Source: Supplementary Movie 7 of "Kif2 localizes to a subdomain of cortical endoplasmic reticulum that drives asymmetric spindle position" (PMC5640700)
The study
The authors use transparent embryos of the ascidian Phallusia mammillata to ask how the cell cortex influences microtubules and the position of the mitotic spindle in early cleavages. They focus on Kif2, a protein of the kinesin-13 family that depolymerises microtubules, and on the centrosome-attracting body (CAB), a cortical structure in the two posterior cells.

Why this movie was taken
To follow tagged Kif2 in a living embryo during division. The embryo carries Kif2::Tomato (red, reports where the introduced Kif2 is) and EB3::GFP (green, microtubule marker), overlaid on bright-field. No drug or inhibitor treatment is mentioned. Single panel, labelled 8-16 cell, vegetal view, posterior at the bottom. The printed clock runs from 00:00 to 07:10, read as min:s; with 216 frames this is about 2 s per frame. Scale bar 30 µm. White circles appear in the last frame; their meaning is not stated in the text available.

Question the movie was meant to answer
Where is tagged Kif2 in the embryo, and does its distribution change during the division?

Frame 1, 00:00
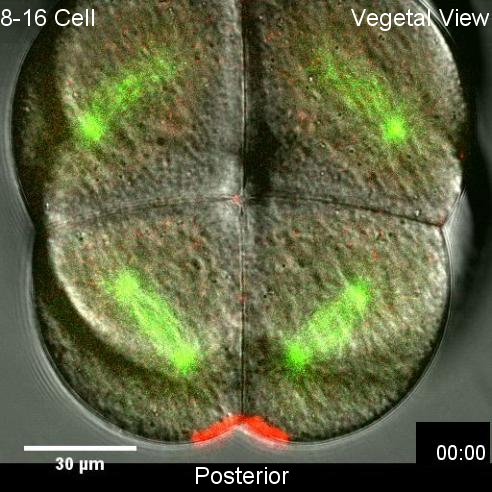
This is an eight-cell ascidian embryo seen from its vegetal side, with four blastomeres in view: an anterior pair (A4.1) and a posterior pair (B4.1), mirror images across the midline. All four are already in mitosis, with bipolar spindles about 24 µm long. EB3, which binds growing microtubule plus ends, is concentrated at spindle poles, where asters nucleate many microtubules, and along the fibres between them. The authors call their still from this recording prometaphase, which fits: nuclear envelopes are gone and no furrow has begun.

Each posterior cell also carries a CAB, a cortical patch known to be rich in endoplasmic reticulum and maternal mRNAs. In ascidians the CAB attracts the spindle, so B4.1 divides unequally and leaves a small posterior germline cell (PMC8691831). Both posterior spindles already fit this, with one pole angled toward the posterior midline yet still about 20 µm short of the cortex.

Tagged Kif2 is strongly concentrated in two patches meeting at the posterior midline, where the CABs lie, with no comparable anterior cortical patch. A much weaker Kif2 signal, less than twice the nearby cytoplasm, also lies along all four spindles and is highest at their poles, although some leak from bright EB3 can't be excluded. A depolymeriser stationed at the CAB could shorten microtubules reaching it. The movie asks whether Kif2 stays there through division.

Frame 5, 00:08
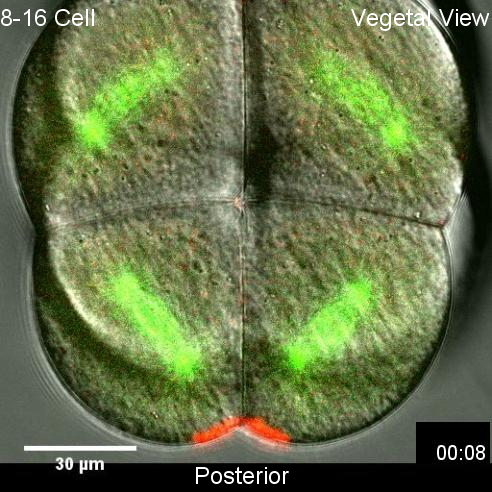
The four spindles hold steady over these eight seconds. In both B4.1 cells the spindle keeps its length (roughly 25 µm pole to pole) and tilt, and the posterior pole comes no clearly closer to the CAB. No furrow has started. Spindle microtubules typically turn over within seconds to tens of seconds, so this constant shape is probably a balance of growth and loss rather than a static scaffold.

EB3 looks stronger at the end, but the rise appears abruptly in all four cells and in the general cytoplasm too, so I would read it as a change in detection or display, not a burst of microtubule growth. The weak Kif2 signal on the spindles does not rise with it, so that signal is not simply EB3 spilling over in the overlay.

Kif2 stays concentrated in the paired CAB patches, with nearly the same extent. Their brightest parts are saturated in the display, so a small loss would not show, and individual molecules could be exchanging with the cytoplasm. With the pole stationary, this interval can't test what Kif2 does to its approach.

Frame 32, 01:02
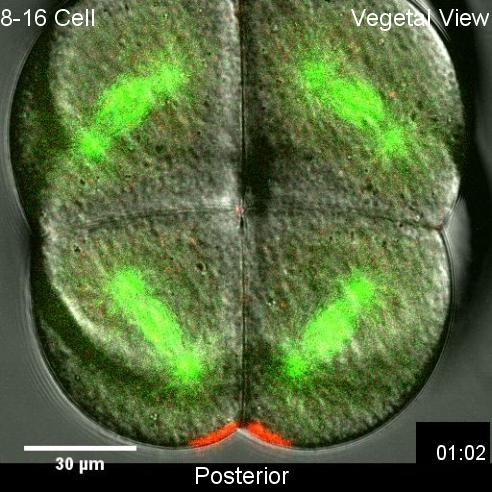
All four blastomeres are probably completing spindle assembly and reaching metaphase, almost in step. For about the first half-minute the spindles stay continuous from pole to pole. From roughly 00:44 each begins to resolve into a broad EB3-rich central body joined by narrower, weaker necks to its polar asters, most clearly in the anterior pair. Poles separate slowly, by about 1–2 µm in B4.1 and perhaps 2–4 µm in A4.1, and furrowing has not begun. The posterior poles gain no clear ground on the CAB.

A weak Kif2 band now builds near the middle of each spindle, in anterior cells as well, while the polar Kif2 fades. Kinesin-13s such as MCAK sit at centromeres in other cells (PMC7147099), so this is probably Kif2 on chromosomes gathering near the equator. It is one band, not two separating groups, which argues against anaphase despite the changed spindle shape, though without a chromosome marker this is inference.

Kif2 remains strongest at the paired CABs, whose patches shrink and dim slightly, by about a tenth on the saturated display. The cytoplasmic signal falls at least as much, so bleaching could explain it.

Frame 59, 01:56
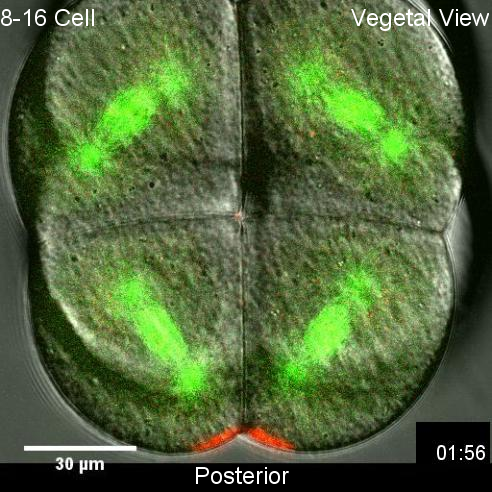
All four blastomeres continue what looks like metaphase, and their spindles lengthen only a little more. Pole-to-pole distance reaches about 28–30 µm in both A4.1 and B4.1, while the EB3-rich central body stays about as long and becomes more distinct from the asters. Slow spindle lengthening can continue until the spindle reaches its steady length, so this need not mean anaphase. No furrow has begun.

Some asters also loosen into wider, more diffuse halos, notably the CAB-distal asters in B4.1 and the medial ones in A4.1. Tilt out of the focal plane is a simple explanation, and the similar asymmetry in A4.1 argues against the CAB as its sole cause.

The mid-spindle Kif2 band sharpens in all four cells and is still undivided along the spindle axis, as expected if sister chromatids have not separated. Most of the posterior poles' movement is shared by the whole embryo; relative to the CAB they gain at most 1–2 µm. Kif2 remains brightest at the CABs, which dim by roughly another tenth, no more than the cytoplasm does, so loss and bleaching can't yet be told apart.

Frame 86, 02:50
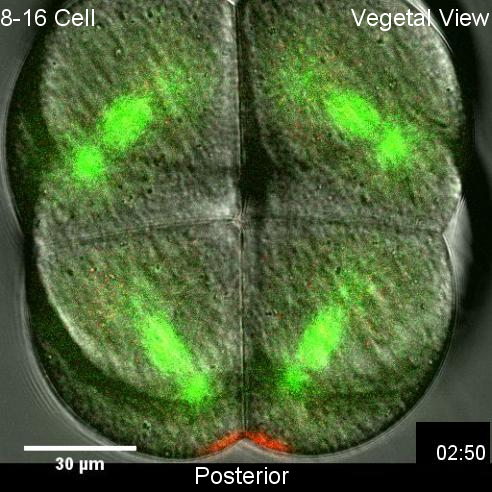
All four blastomeres probably remain in metaphase, and the two asters of each spindle grow increasingly unequal in this plane. The CAB-distal asters in B4.1 and the medial asters in A4.1 spread into faint, partly radial halos, while their partners stay compact and the spindle bodies stay EB3-rich. Both poles share one cytoplasm and one Cdk1 state, so an end-specific change makes spindle tilt out of focus the strongest candidate, and pole-to-pole length is now hard to judge. The Kif2 band in mid-spindle persists and has not separated into two groups.

In B4.1 the spindle body and its near pole shift posteriorly together, but much of that is embryo drift: relative to the CAB, one pole gains about 1 µm and the other less.

The main change is at the CABs. Their Kif2 patches become plainly thinner and dimmer, losing more than a third of the signal they showed at 01:56, and one CAB fades ahead of the other. The cytoplasmic signal falls only about a tenth over the same interval, so bleaching alone cannot account for the loss. Release from the cortex is likely, although a change of focus could add to it. No furrow has formed.

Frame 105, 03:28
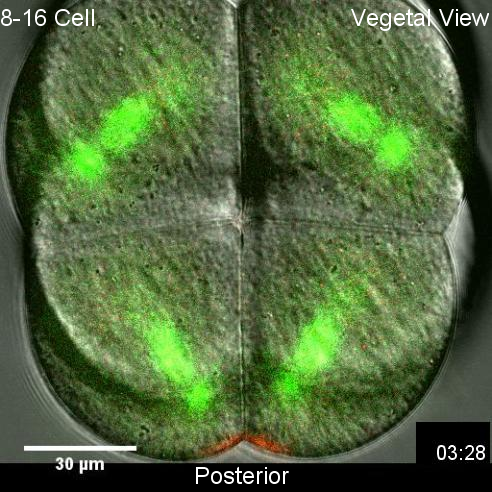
Chromosomes probably begin to separate now, so this is the likely start of anaphase. In one B4.1 cell the mid-spindle Kif2 band lengthens along the spindle from about 03:10 and by 03:28 shows two groups roughly 7–8 µm apart; its partner is just beginning to do the same, at about 5 µm. Kif2 near kinetochores or centromeres would behave this way as sister chromatids part, although no DNA marker confirms it. The asters that had stayed compact also begin to widen, most clearly in A4.1, as expected when Cdk1 activity falls, while tilt may still explain why the opposite asters look so much fainter.

In B4.1 the near poles gain about 1 µm on the CAB on both sides after allowing for embryo drift. That is close to measurement error, but being bilateral it fits a continuing slow approach. About 14–17 µm still separates each pole from the CAB.

Kif2 at the CABs roughly halves again, leaving about a quarter of the signal displayed at the start, while the cytoplasm hardly dims. Loss from the cortex is therefore the best reading, with focus drift a possible contributor. No furrow has formed.

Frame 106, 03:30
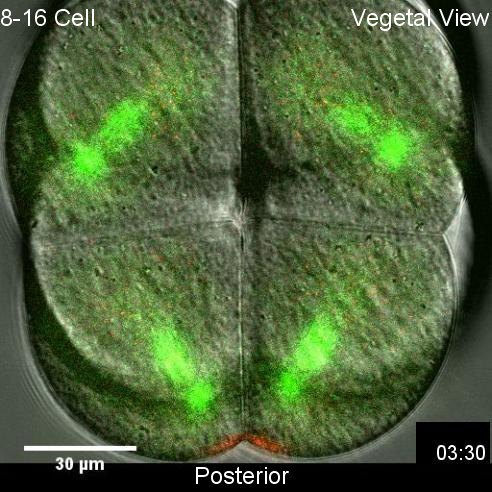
The embryo itself probably did almost nothing in these two seconds. In all four blastomeres at once, the EB3-rich spindle bodies become smaller and dimmer, the A4.1 medial asters and B4.1 CAB-distal asters fade further, and the lateral A4.1 asters stay bright, as do the poles nearest the CAB. The cell contacts at the centre of the embryo change sharpness too, so this is most likely a shift in focal plane, not sudden microtubule loss.

The shift is still informative: the two ends of each spindle respond differently, as expected if they lie at different depths. That strengthens tilt as the main reason for the unequal asters, although real astral growth in early anaphase isn't excluded.

The poles keep their distance from the CAB, and no furrow has formed. Kif2 at both CABs drops by about a fifth in this single step, which belongs to the change of plane. It cannot explain the larger, gradual fall that came before. Small speckles near the faint asters look clearer, but a new plane could reveal these, so I can't call it recruitment.

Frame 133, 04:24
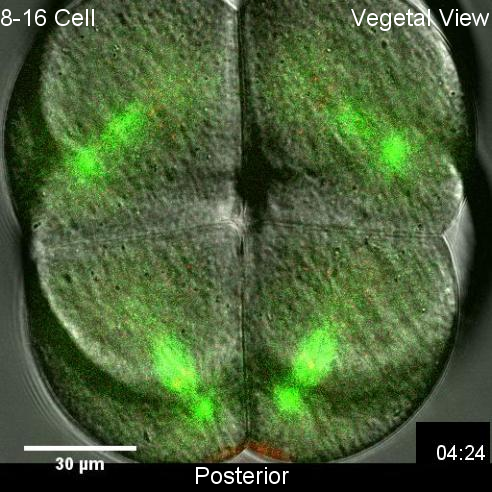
The posterior cells move through anaphase. In one B4.1 cell the two Kif2 groups on the spindle draw apart from about 8 to 12 µm, close to 5 µm per minute, with the EB3-rich midzone between them. The CAB-facing group brightens steadily and closes on its pole; in the other cell the same group is clear and its partner still faint. Paired groups also begin to part in A4.1. This is the movement expected of segregating chromosomes carrying Kif2, although DNA is not labelled, and the change of focal plane may have helped reveal them.

After allowing for embryo drift, each near pole gains roughly 1.5–2 µm on the CAB, leaving about 13–16 µm. Cortical pulling, midzone sliding or both could do this. The A4.1 midzones fade while their lateral asters persist, probably partly because they lie at a different depth. None of the cells shows a furrow.

Kif2 at the CABs keeps falling and is now below a tenth of the signal displayed at the start, faintest in one cell, while the cytoplasm loses only about a tenth. The cortical pool is being lost, though nothing here proves that the same molecules reach the spindle.

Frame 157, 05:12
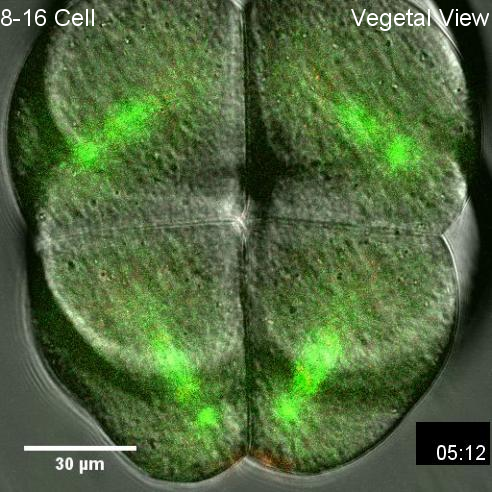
Both B4.1 cells are probably beginning cytokinesis, the first sign of it in this movie. Their posterior-lateral margins flatten, and by about 05:00 one is clearly indented while the region bearing the CAB bulges out. That indentation lies roughly where a plane through the EB3-rich midzone, perpendicular to the spindle, would meet the surface. This is where midzone and astral signals typically activate RhoA and actomyosin, so a furrow here would cut off a small posterior daughter. No new membrane crosses the cells yet, and A4.1 shows no clear furrow.

The near poles move 2–4 µm posteriorly, widening their gap from midzones that stay in place and become slimmer. The CAB surface moves almost as far while the central cell contacts hold still, so this is posterior elongation rather than drift, and the poles gain only about 1 µm on the CAB.

The paired Kif2 groups on each B4.1 spindle separate further, to about 16 µm in one cell and 12 µm in the other, flanking the midzone as late-anaphase chromosomes should. The CABs keep only a trace of Kif2, now less conspicuous than these spindle groups and clearest in one cell.

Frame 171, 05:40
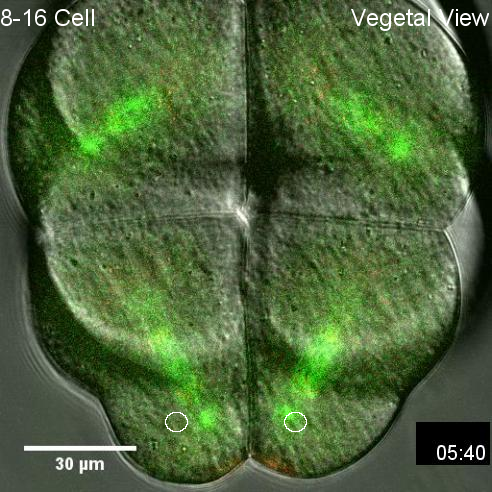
Both B4.1 cells are now clearly in cytokinesis. The indentation seen earlier on one posterior-lateral flank deepens and its counterpart appears in the other cell, setting off a rounded posterior lobe. Contractile actomyosin is the likely driver. A plane from each furrow, perpendicular to the spindle, passes within a few micrometres of mid-spindle, between the two Kif2 groups, so the unequal division follows the off-centre spindle; no membrane yet separates the daughters. A4.1 shows no comparable new furrow, although its anterior margin lies partly outside the field.

The near poles hold their distance from the CAB while the midzones and central cell contacts shift about 2 µm anteriorly, so spindle and embryo both stretch. The midzones also slim and fade, consistent with telophase bundling, though focus could contribute.

Paired Kif2 groups now flank the midzone clearly in both B4.1 cells, about 18 and 15 µm apart, and they are separating more slowly. That fits chromosome masses nearing the end of segregation better than a CAB-directed pool. Only a faint rim of Kif2 is left at the CABs, mainly in one cell. White circles, unexplained, now lie near the posterior asters.

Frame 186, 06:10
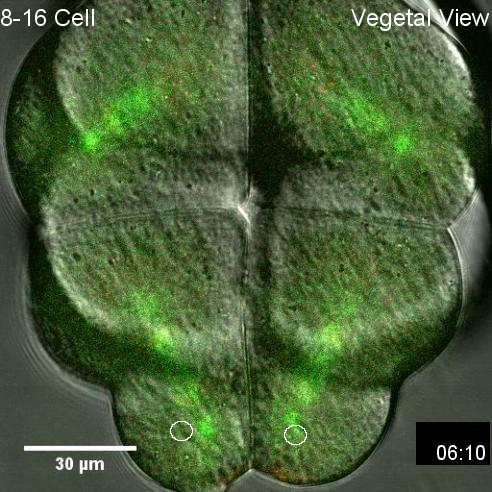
Both B4.1 cells carry cytokinesis further. Each posterior-lateral furrow has moved inward by about 3 µm, so the posterior lobes round up as incipient small daughters. A line from each furrow, perpendicular to the spindle, still crosses close to mid-spindle, the expected site of midzone-guided actomyosin constriction. No completed membrane is visible yet, and A4.1 shows no clear new furrow.

EB3 thins between two rounder patches where Kif2 and EB3 overlap, about 17–18 µm apart in each B4.1 cell, so they have almost stopped separating. The patches lie on either side of the furrow plane and about 8–9 µm inside the posterior poles, so this Kif2 is probably not centrosomal. Having parted from one mid-spindle band, they most likely mark separated chromosomes or re-forming nuclei, but without a DNA marker spindle remnants remain possible.

The posterior poles move about 2 µm with the lobes and gain nothing on the CABs. A thin residue of Kif2 persists at the CABs, more visible in one cell than the other, but the strong cortical enrichment of early mitosis is gone.

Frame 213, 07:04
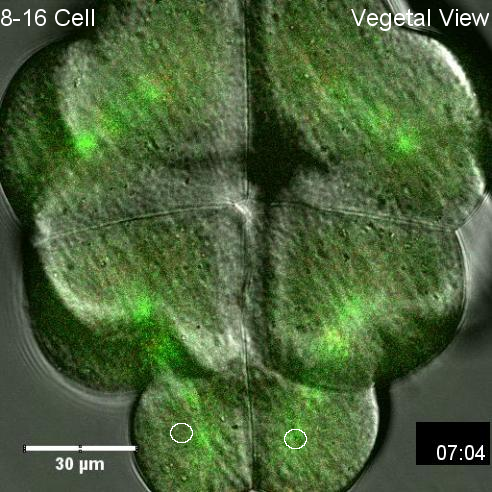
Cytokinesis in both B4.1 cells is now well advanced, and a boundary appears between the daughters. The flank furrows move in by a further 4–5 µm, and from about 06:46 a curved edge runs from the midline toward the furrow, clearest in one cell. It separates a large anterior cell from a small posterior one, the expected B5.1 and germline-lineage B5.2. EB3 still spans the division plane in one cell, so neither complete closure nor abscission can be claimed.

EB3 spreads and dims at the posterior asters while the CAB-distal ones stay brighter; late aster expansion or focus could explain this. The Kif2–EB3 patches weaken unevenly, leaving one large-daughter patch distinct.

A4.1 may now be starting cytokinesis: its midzones fade, its paired Kif2 groups stand well apart, and shallow anterior-lateral notches lie roughly on the expected planes, though underlying animal cells could contribute and the anterior margin is partly out of view.

The lobes extend about 5 µm posteriorly, outpacing the poles. The thin residue of Kif2 at the CABs stays visible until they largely leave the field, so its final disappearance cannot itself be read as loss.

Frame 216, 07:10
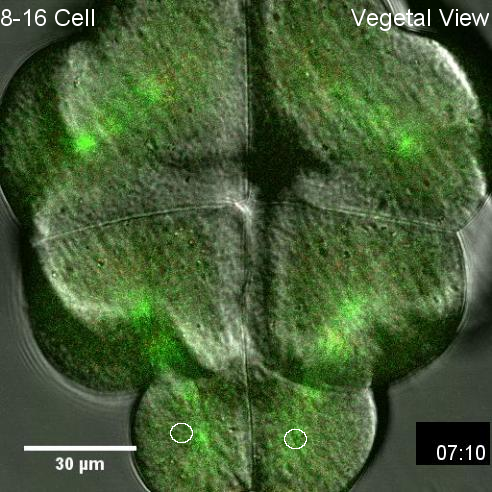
The two B4.1 cells are still completing their unequal division, and these last six seconds show no new step. Furrow movement stays under 1 µm, about what the preceding ingression rate would predict over so short a time, so this does not show that constriction has stalled. The curved boundary between the large and small daughters persists, most clearly in one cell. EB3 still spans the division plane in the other, leaving closure and abscission unresolved. One posterior aster looks slightly more focused, but the change is too small to separate from flicker. A4.1 gains no clearer furrow.

The Kif2–EB3 patch in one large daughter also persists, so it is not a momentary fluctuation, and its history of parting from a sister group makes a re-forming nucleus or its chromosomes the likeliest identity. The CABs now lie essentially beyond the field, so this ending cannot test their Kif2. The movie as a whole shows Kif2 strongly at the CABs early in mitosis, lost from them through metaphase and anaphase, and present as a weaker pool on the spindle. Without a perturbation it cannot show that Kif2 positions the spindle.

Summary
In each B4.1 cell of this eight-cell embryo, an off-centre, obliquely oriented spindle sets up an unequal division beside a CAB that starts out rich in tagged Kif2 and loses nearly all of it. EB3 shows the offset already established at 00:00, with the nearer pole about 20 µm from the CAB.

Until about 03:00 the spindles of all four cells visible from the vegetal side are probably in prometaphase and metaphase. They lengthen to about 28–30 µm and, from 00:44, resolve into an EB3-rich body and two asters, while weak Kif2 gathers in one mid-spindle band. From about 03:10–03:30 that band splits into two groups that move apart, the probable start of anaphase. They reach about 17–18 µm apart in B4.1 by 06:10. The posterior poles slowly approach the CABs, leaving about 13–16 µm by 04:24.

Furrows first appear in B4.1 at about 05:00 and are clear by 05:40, close to mid-spindle, as expected for midzone-guided actomyosin, which is not labelled. By 07:10 a curved boundary separates large anterior from small posterior daughters (expected B5.1 and B5.2), with closure unproven.

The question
The movie shows both where tagged Kif2 is and that its distribution changes. It begins at the paired posterior CABs, with no comparable anterior cortical patch. The displayed CAB signal falls to about three quarters by 01:56, a quarter by 03:28, under a tenth by 04:24 and a trace by 05:12. The early values underestimate the loss because the brightest parts are saturated. Between 01:56 and 04:24 the CABs lose about nine tenths and the cytoplasm only about a quarter, so bleaching is not enough. A focus shift at 03:30 accounts for one step of about a fifth.

A companion recording (Supplementary Movie 8) supports true loss: from nuclear envelope breakdown, Kif2 at the CAB falls to about a fifth relative to Plk1, which stays there, and paired Kif2 groups later flank the spindle midzone. The same spindle pool appears here in all four cells. The movie does not prove that molecules move from CAB to spindle, what Kif2 does, or that endogenous Kif2 behaves identically. The end cannot test the CABs, which have left the field.

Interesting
First, Kif2 on the spindle behaves like a chromosome-associated pool: one mid-spindle band becomes two groups separating at about 5 µm per minute and then slowing. Kinesin-13 MCAK is centromeric in other cells (PMC7147099). I have moderate to high confidence in the movement and moderate confidence in the identity. Imaging Kif2 with histone and kinetochore markers, without EB3, would test this.

Second, B4.1 furrows clearly before A4.1 here, although their spindles change almost together. I have low confidence that this is a real delay: the anterior margin is partly outside the field, and in Supplementary Movie 6 the anterior furrows appear no later than the posterior ones. Whole-embryo imaging of membrane and active RhoA would settle it.

Third, much of the posterior poles' approach, about 2–4 µm between 01:02 and 03:30, takes place while Kif2 is leaving the CAB. Loss of a depolymeriser could let microtubules reach that cortex and be pulled, but the coincidence is no proof, and each pole still stops well short. Confidence is moderate for the timing and low for the mechanism. Holding Kif2 at the CAB through mitosis, or removing it earlier, while tracking the pole in three dimensions would test this.

